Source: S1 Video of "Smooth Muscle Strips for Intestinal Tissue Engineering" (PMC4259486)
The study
The authors strip the circular and longitudinal muscle layers together from the intestine of 3-5-day-old Lewis rat pups, mince them into pieces under 500 µm (muscle strips, MS), and compare these in culture with enzymatically dissociated smooth muscle cells.

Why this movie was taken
It is part of the assessment of contractile function of MS after 14 days on collagen-coated plastic; no drug is mentioned. It is a single panel at 100x magnification. Adherent MS are described as about 200 µm across, with cells growing outward from them; nothing is labelled in the frames. The picture appears to be a computed difference from the first image, not a raw view: in the paper's MATLAB display, gray is no change, black an increase and white a decrease in intensity. Cultures in this section were loaded with the green calcium indicator Fluo-4, but whether this movie shows fluorescence or transmitted light is not stated. Movement can also produce black or white. Frame interval and duration are not given; no scale bar or clock is visible.

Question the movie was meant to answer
Does the shape or projected area of cultured MS change during the recording, and if so, where and in what way?

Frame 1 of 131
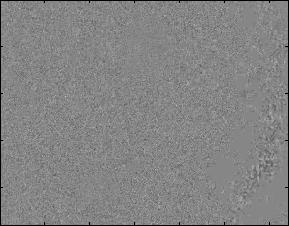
The muscle strip is at or near its reference state, with no coordinated contraction yet evident. Because the strip was minced rather than dissociated, it should keep smooth muscle cells beside the interstitial cells of Cajal (ICC) and enteric neurons and glia, though none can be identified here. In intact gut, ICC generate slow waves that spread electrically into the muscle. Depolarisation opens L-type calcium channels, calcium-calmodulin activates myosin light-chain kinase, and phosphorylated myosin pulls on actin, so coupled cells shorten together; neurons adjust the strength and timing. The recording asks whether such a unit still works after 14 days on collagen, with no drug mentioned. A contracting strip should draw in its free margins while adhesions and outgrowing cells resist, leaving a thin band along each displaced margin whose sign depends on whether the strip is brighter or darker than what it uncovers.

Most of the field shows only fine, mixed grain around gray, as expected from noise without net displacement. A curved zone of coarser texture lies between featureless patches. It probably borders an area that is saturated or has no signal, so neither its texture nor the patches' flatness says anything about quiet or active tissue. The strip's outline, and hence its area, cannot yet be judged.

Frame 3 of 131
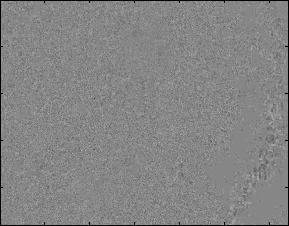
The muscle strip shows no coordinated shortening by frame 3, so it still appears mechanically close to its reference state. Frame 2 is uniformly gray, which identifies it as the reference image itself. The faint grain in frame 3 is therefore the difference between two neighbouring images, and no band yet marks a margin being drawn in or pushed out. The curved zone keeps its place beside the flat patches, and its grains rearrange without direction, as flicker at the edge of a saturated or signal-free area would.

This stillness does not mean the muscle is inactive. In intestinal muscle, phasic contractions are separated by quiet intervals, when membrane potential and cytosolic calcium are too low to drive much cross-bridge cycling. Steady tone held against the collagen attachments would also cancel out in a difference from the reference, so the strip could be relaxed, contracted or partway between. Neighbouring frames of unknown spacing cannot separate these possibilities.

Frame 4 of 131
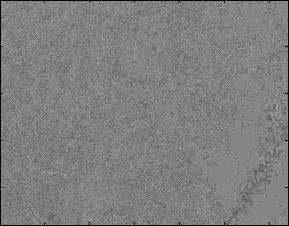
The muscle strip still shows no coordinated shortening, but the whole field has shifted slightly. Nearly all of it leans toward black, meaning slightly higher intensity than in the reference, and the curved zone does the same. No margin of any strip has clearly been drawn inward.

If this is Fluo-4 fluorescence, a small rise in cytosolic calcium could give one-signed brightening before force builds, since myosin light-chain phosphorylation lags calcium. However, the shift arrives in a single frame across tissue and open areas alike, while the flat patches stay largely gray. A small change in illumination would do the same, sparing saturated or signal-free areas, and is the simpler explanation. One frame cannot exclude flicker; a calcium rise or contraction should persist, grow, or become localised to the tissue.

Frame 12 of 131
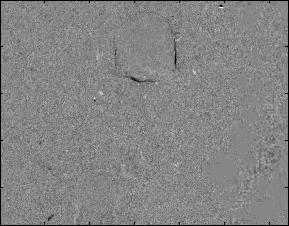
A compact muscle strip now becomes recognisable because its margins are moving, most likely slowly outward as it relaxes. Its lower margin changes first, then its two sides, and the change builds gradually from about frame 5 without reversing. The thin black lines on opposite sides share one sign, whereas sideways drift would make one black and the other white. The sign alone is ambiguous: black would mark retreat if the strip is darker than its surroundings, but spreading if it is brighter. In the same study's carbachol movie, where calcium indicator makes the strips bright, margins they vacate turn pale and ground they advance over turns black. On that reading this strip is widening, so its projected area is probably rising slightly and unevenly, with the upper margin barely changed, perhaps because it is better anchored.

The reference image then caught the strip partly contracted. Calcium removal and dephosphorylation of myosin light chains would lower cross-bridge force, letting stretched collagen attachments pull the tissue back out, though none of these steps is visible. The interior stays near gray. Small spots appearing outside the strip may be neighbouring cells displaced with it.

The curved zone has returned to mixed texture and does not follow the strip.

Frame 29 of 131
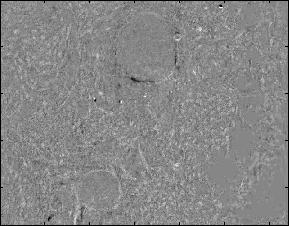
The muscle strip finishes relaxing, contracts quickly, and then begins to relax again, which suggests phasic activity. Its black margins are deepest near frames 15-17. From about frame 18 all sides reverse together, passing halfway near frame 20: the left and upper edges become faintly pale, the right returns only to its reference level, and the lower-left stays black but weaker. The interior shifts slightly toward black at the same time. By 29 the lower and right margins have clearly darkened again, with the left fainter. If pale marks tissue drawing inward, projected area falls over a few frames and then slowly recovers.

The near-simultaneous reversal fits electrically coupled smooth muscle cells shortening together, whereas relaxation, limited by calcium removal and myosin dephosphorylation, is slower. Surviving ICC could pace this, but smooth muscle can also cycle by itself, and nothing here identifies the source.

A second, smaller rounded mass, probably another strip, gains a faint pale rim. Its own signal also fluctuates weakly, shifting toward black near frame 19 and paling again by 29. Texture coarsens gradually across the field; creeping outgrowing cells or slight focus change could explain that.

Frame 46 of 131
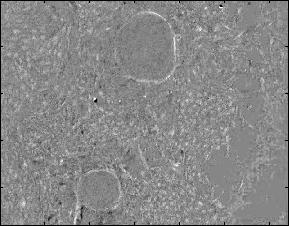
The larger muscle strip finishes a slow relaxation and then contracts abruptly, so this looks like a repeating phasic cycle. Its dark left, right and lower margins strengthen to about frames 36-38 as the tissue spreads, reverse within about three frames around 41, and give way to a pale rim along the upper, right and lower edges that is near its peak by 46. Half-reversal comes about 21 frames after the previous contraction. The interior turns slightly toward black as the rim turns pale, as it would if the tissue thickened or Fluo-4 reported more calcium. The left edge only just passes its reference level, perhaps being better anchored. The same sign on upper and lower edges argues against simple drift.

This contraction draws most of the margin inside the outline of the reference image, so projected area is now probably smaller than it was then. The fast shortening fits coupled cells recruited together; the long spreading phase before it fits slow loss of cross-bridge force. One displaced spot below the strip changes sharply as the strip contracts, consistent with mechanical coupling.

The smaller strip's rim grows paler overall. Its interior and attached tissue also shift toward black within a few frames near 33 and again near 44, about 11 frames apart, suggesting a faster rhythm of its own.

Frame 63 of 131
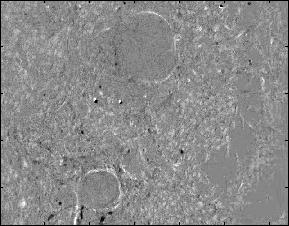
The larger muscle strip relaxes slowly from its second contraction and starts a third at the very end. Its pale rim is strongest near frames 46-48, then thins; by 53-55 the left, lower-left and lower right side have turned dark, and they are darkest near 60-61 as the tissue spreads outward. Around 62-63 the darkening reverses, with the right and lower-right already pale at 63 while the left stays faintly dark. Half-reversal falls about 23 frames after the last, strengthening the case for rhythmic activity, possibly paced by surviving ICC or by the muscle itself. Projected area probably recovers over about 13 frames and then begins to fall again.

Relaxation is uneven: the upper edge and upper right side stay partly pale even when the rest is dark. Calcium clearance, attachment stiffness or a slow shift of the whole strip could each differ around the margin and produce this.

The smaller strip's rim goes on paling without reversing, but a weak fluctuation rides on it. The interior and the tissue attached below and beside it pale slowly, then shift toward black near frame 57, about 13 frames after the last such event. It therefore appears active, but not at the larger strip's beat.

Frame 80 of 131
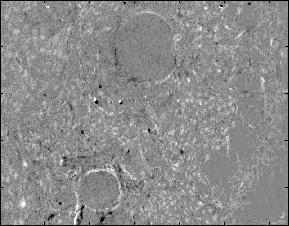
The larger muscle strip completes its third contraction and then relaxes. Its right and lower edges go from faintly to strongly pale within about three frames, peak near 69-71, then fade from 72. By 77-80 the left and lower-left edges have darkened, with the lower right side just starting. Half-reversal near frame 64 came about one cycle after that near 41, supporting a regular rhythm.

Phasic smooth muscle usually shortens faster than it relaxes, because a calcium-driven upstroke recruits coupled cells together while relaxation waits for calcium removal and myosin dephosphorylation. The fast pale phase and slow return match that order. The pale bands also lie slightly farther in than the earlier black ones along most of the margin, so the edge is indeed drawn inward when it turns pale. Projected area therefore probably falls quickly and recovers slowly.

The strip's interior turns toward black with the contraction, although a field-wide brightness step at frame 66 adds to this. The upper edge brightens and fades with the others without clearing. One displaced spot near the strip shifts further as the rim turns pale, as if attached tissue were moved.

The smaller strip's own weak fluctuation continues, shifting toward black near 66 and again near 80, and its rim keeps growing paler. Its cycle is close to half the length of the larger strip's.

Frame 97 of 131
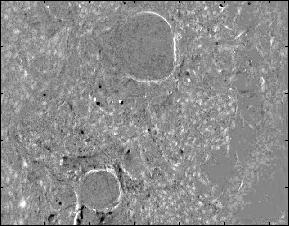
The larger muscle strip finishes relaxing and then contracts a fourth time, which makes a regular rhythm more secure. Dark left and lower-left edges persist to about frame 84, then give way by 86 to a pale upper, right and lower rim that peaks near 90-92, with half-reversal again about 23 frames after the last. By 97 the right side is only slightly weaker, but the lower-left has lost most of its paleness, so relaxation is slow and uneven.

The fast inward movement fits a calcium-driven upstroke in coupled cells, and the slow return fits relaxation limited by calcium removal and myosin dephosphorylation. The interior turns toward black in step with the rim, most clearly in its lower half, and fades with it. That could be a calcium rise if this is Fluo-4, or thicker tissue as the strip draws together; its repetition with the beat makes image noise unlikely.

The left edge loses its darkness without turning clearly pale, so area change is uneven, probably through local anchorage. The right and upper edges start each cycle paler than the last, which could be rising tone or a slow shift of the strip.

The smaller strip keeps a pale rim and its weaker, faster fluctuation, shifting toward black near 81 and 94, so it does not share the larger strip's beat.

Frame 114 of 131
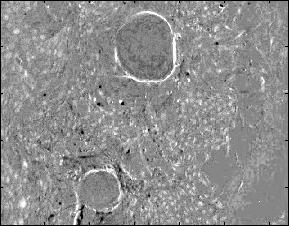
The larger muscle strip finishes a slow relaxation and then contracts for a fifth time, more completely than before. Its pale rim fades until about frames 107-108, with darkening on the left, then returns abruptly, passing halfway near 110-111 and becoming stronger still by 114. Half-reversal is about 23-24 frames after the last. Here the left and lower-right edges also turn pale, so the margin is drawn inward almost all round. Projected area falls further and more evenly, probably because more coupled smooth muscle is recruited or the left anchorage yields. The edge now sits about 3% of the strip's radius inside its early widest position, a rough estimate that includes any slow creep.

The interior also turns toward black in patches, with a darker fringe just inside parts of the rim. That fits tissue drawing inward and thickening, perhaps with a Fluo-4 calcium rise. A pale line extending from the lower-left corner may be attached tissue being pulled, and displaced spots below the strip shift a further step as it contracts.

The upper and right edges did not fully clear before this beat, suggesting incomplete relaxation or slow drift. The smaller strip's rim pales further, and its own weak fluctuation shifts toward black near 107, just before the larger strip contracts; with cycles of different length this is probably chance.

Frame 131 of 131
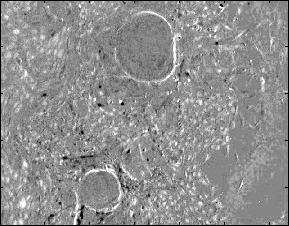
The larger muscle strip holds its fifth contraction briefly, then relaxes slowly, and the recording ends before it finishes. Its pale rim is strongest near frame 117 and thins steadily from about 120. The left and lower-left margins lose most of their paleness, while the right and upper-right stay pale. Projected area is therefore growing back unevenly, with residual shortening or slow drift on the right.

The dark interior patches fade too, about half gone by 125-129. That is close to the pace of the lower-left rim and ahead of the left and right sides. Because the interior follows the beat, noise is unlikely, but it does not clearly lead the rim. Falling calcium could contribute if this is Fluo-4, and tissue thinning as the strip spreads would do the same. The pale line at the lower-left corner weakens with the rim, supporting attached tissue being pulled and released; the displaced spots below creep on rather than return.

The smaller strip is not unchanged: its interior and attached tissue shift toward black near frame 119 and pale again before the end. Overall, the larger strip contracts repeatedly and the smaller one fluctuates about twice as often, both without any visible trigger. That is consistent with local pacing by ICC or muscle, which this movie cannot distinguish.

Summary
A muscle strip keeps coupled smooth muscle cells together, probably with ICC and enteric neurons. In gut muscle generally, depolarisation admits calcium, myosin is phosphorylated and the cells shorten together; calcium removal and dephosphorylation then let attachments pull the tissue back. Times here are frame numbers, as the interval is unknown.

The reference image (frame 2) caught the larger strip partly contracted. Its margins darken to frames 15-17 as it spreads, then it contracts five times, with half-reversals near 20, 41, 64, 87 and 110-111, about 21-24 frames apart. Each contraction draws the margin inward over a few frames, and relaxation takes longer. The interior changes with every beat. The fifth is strongest and involves nearly the whole margin; by 131 relaxation is incomplete. A smaller strip and the tissue attached to it fluctuate weakly about every 12 frames, while its rim pales steadily. No trigger is visible, so both rhythms are probably spontaneous, with their pacemakers unidentified.

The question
Yes: the larger strip's outline changes repeatedly. Its margins are dark near 15-17, 36-38 and 60-61, and less completely near 83 and 107. They turn pale near 22-24, 46-48, 69-71, 90-92 and 115-118. Same-sign change on opposite sides argues against simple sideways drift. Along most of the margin the pale bands lie farther in than the dark ones, and in the study's carbachol movie receding strip margins also turn pale, so pale marks smaller projected area. The edge travels about 3% of the strip's radius between its early widest and its smallest position, or roughly 5% of area, an estimate that includes slow creep. The right and lower edges move most consistently; the left turns clearly pale only in the fifth beat. The smaller strip's fluctuation is too weak to show whether its area changes.

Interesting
First, the two strips run at different rates, about 23 and 12 frames per cycle, although they share a dish. Outgrowing cells therefore do not lock them together, and pacing may be local. In the study's calcium movie, a strip and an adjacent "ganglion" both brighten rhythmically. In another culture of intestinal muscle cells, blocking anoctamin-1 with niflumic acid stopped contractions (PMC5931477), so recording both strips with that block, or with nerve activity blocked, would test whether each has its own ICC pacemaker.

Second, the larger strip's right, upper and lower edges relax less completely each cycle, while the left does not. This could be rising tone or compaction, but a slow shift of the strip, focus drift or bleaching is plausible because the smaller strip's rim also pales. Tracking fixed substrate marks in raw images, then relaxing the muscle with nifedipine or zero calcium, would separate these.

Third, the larger strip's interior brightens with each beat, about in step with the rim. This could be calcium or thickening tissue, and the recording mode is not stated. Fluo-4 with a calcium-insensitive reference dye, plus edge tracking and myosin inhibition, would test it.

